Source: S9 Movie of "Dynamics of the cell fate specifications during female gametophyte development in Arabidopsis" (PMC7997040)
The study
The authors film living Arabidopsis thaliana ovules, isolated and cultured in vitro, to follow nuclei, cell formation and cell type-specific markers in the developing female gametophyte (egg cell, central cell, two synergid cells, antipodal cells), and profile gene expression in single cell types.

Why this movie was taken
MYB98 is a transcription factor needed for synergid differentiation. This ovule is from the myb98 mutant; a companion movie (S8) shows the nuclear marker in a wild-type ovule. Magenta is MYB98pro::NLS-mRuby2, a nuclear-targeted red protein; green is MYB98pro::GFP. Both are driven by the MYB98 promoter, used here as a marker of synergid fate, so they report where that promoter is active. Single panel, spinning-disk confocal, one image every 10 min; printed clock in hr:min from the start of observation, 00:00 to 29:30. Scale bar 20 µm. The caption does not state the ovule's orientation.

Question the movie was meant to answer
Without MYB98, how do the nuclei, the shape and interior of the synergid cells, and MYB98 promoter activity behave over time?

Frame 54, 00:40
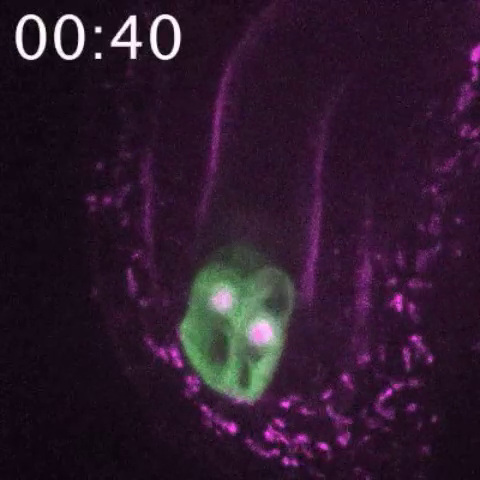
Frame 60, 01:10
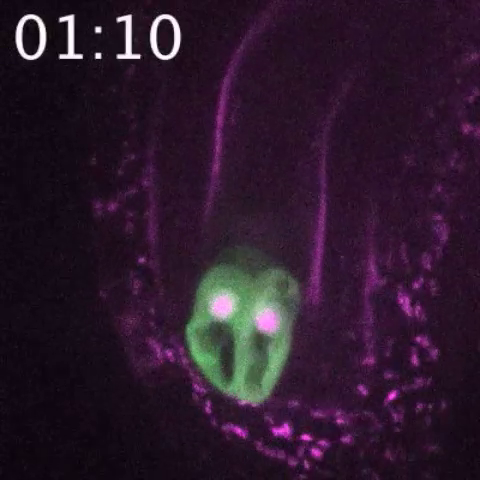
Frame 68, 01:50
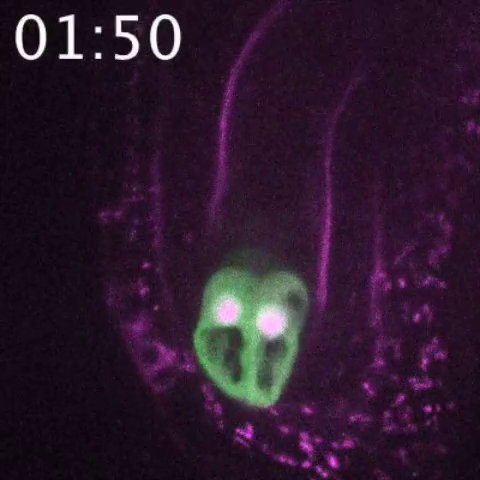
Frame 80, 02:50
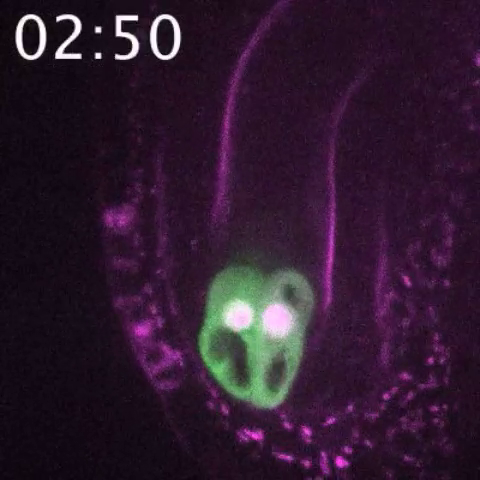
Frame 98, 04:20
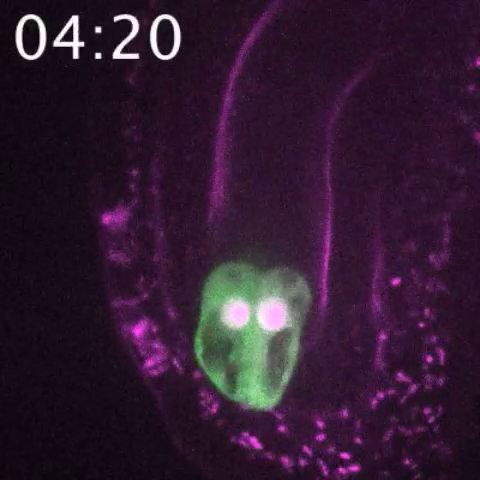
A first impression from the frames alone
Egg-like reversed polarity comes first, then each cell converts to a synergid-like layout at a different time. Seen: from 00:40 to about 08:20 both nuclei usually sit chalazal to a large micropylar vacuole. The second cell then fills its micropylar half with GFP-rich cytoplasm by about 11:00. The first cell keeps a large micropylar vacuole past 12:30 and fills in only between about 13:00 and 17:50. Known: mature wild-type synergids have a micropylar nucleus and a chalazal vacuole, and egg cells have the opposite. Inference: without MYB98, polarity may be delayed or drawn toward an egg-like default and then corrected cell by cell. It could also be a normal immature stage. The staggered switch argues against one whole-ovule trigger.

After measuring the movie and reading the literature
Misplaced synergid vacuoles shrink unequally in one mutant
In one myb98 mutant ovule, both synergid cells have large vacuoles at the end where dense cytoplasm is expected, and these shrink gradually, earlier in one cell than in its sister, while the nuclei stay near mid-cell; whether losing MYB98 causes this timing is untested.

What cannot be tested comes first. The claim that cells 'convert' from egg-like to synergid-like needs stage-matched wild type with cytoplasmic GFP, z-stacks and an egg marker. None exists for this ovule. Everything below concerns two cells in one ovule, seen in one view.

In wild-type synergids the vacuole is described as chalazal and the nucleus as micropylar. I measured GFP-dark area on each side of each nucleus in the mutant. From 2 to 6 h the micropylar vacuole was larger in 24 of 24 frames for both cells at the main setting, and in at least 23 of 24 at every setting. It is not a pure reversal: chalazal vacuoles are already visible in both cells at the first frame, and the authors' figure marks four vacuoles.

The stagger is present in this view. At 12-14 h the micropylar vacuole still dominates in 12 of 12 frames in the left cell but 2 of 12 in the right. The right cell was earlier at five of five settings, yet the gap ranged from 1.7 to 7.7 h. Loss is gradual, and small vacuoles reappear in the right cell. A second measure, the GFP ratio between halves, rises in both cells together and shows no stagger. A slow tilt could contribute.

The nuclei do not clearly relocate. Through 14 h they stay at about 0.6 (left) and 0.5-0.6 (right) of cell length, and Fig 4C places myb98 nuclei farther from the micropylar end than wild type. After about 18 h the image is too dim and blurred to read.

One wild-type ovule, S8, shows a filled micropylar half and a darker dome from its start. This speaks against a normal phase, but the signal is weak leak, stage is unaligned, and the dome may be the egg cell. None of five other movies can test the stagger. In S14 one mutant synergid gains an egg marker and its sister does not: sisters can differ, but that change runs toward egg, not away from it.

The paper already reports disturbed vacuole polarity and mobile nuclei in myb98, and suggests an egg/synergid mixture. Fig 4B shows these layouts from this ovule. Only the time course and stagger are left as new, in a single ovule. I judge this a modest refinement of a reported phenotype. An egg-like default later corrected is unlikely (about 10%).

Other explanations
1. Normal immature stage. For: clocks start at onset of observation, not cellularization. Against: the earliest S8 frames lack micropylar vacuoles and the text says wild-type nuclei were always micropylar; S8 may simply start later. About 15% as the main cause.
2. Optical plane or slow tilt. For: one view, drift, growth, late loss of contrast; the GFP ratio shows no stagger. Against: between 10 and 13 h both nuclei stay in view while the left micropylar vacuole persists and the right has shrunk. About 10% as main cause; may contribute to the stagger whatever the main cause.
3. Egg-like default then correction cell by cell (first reader). For: the early layout resembles an egg cell. Against: chalazal vacuoles at 00:00, no clear nuclear relocation, no egg marker; in S14 and Fig 7 one synergid gains an egg marker with time, the opposite order. About 10%.
4. Fading or blur: applies after about 18 h; cannot by itself explain a difference between cells within the same image.

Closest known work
PMC7997040 (source; opened): the nearest result, same ovule. Same: disturbed vacuole polarity and mobile nuclei in myb98. Also reports sister asymmetry at marker level: one synergid gains CDR1L2 in 65% (n=17), EC1.1 in a synergid in 50% (n=10). Differs: no timed vacuole series per cell. Left as new: only the time course and stagger in this ovule. PMC10980338 (opened): commentary on Susaki 2023, actin needed for synergid polarity and secretion; passages read do not treat myb98 vacuoles. PMC10052382 (cited there; not opened). PMC9513470 (search 27; not opened): tonoplast proton pumps and nuclear localization in the female gametophyte. eostre, lachesis and amp1 papers: not opened, known here through citations. Four searches (26, 27, 36, 39) showed nothing on timing of vacuole position in myb98.

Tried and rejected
A check returned nothing. A check tracker: right nucleus discarded at 6.5-9.2 h, both after 18.7 h. A check: micropylar/chalazal split not used after about 14 h. GFP ratio: no stagger. S5 and S7 do not resolve vacuoles in both synergids; S6 shows a wild-type synergid nucleus but no vacuole (33). S14 dark holes could be nucleus or vacuole, not scored (35). By eye, wild-type nuclei in S8 also lie about midway along the whole leak outline (34); if the dome belongs to the synergids this weakens nuclear position as a contrast with wild type, and if it is egg there is no chalazal vacuole to compare. Not resolved.

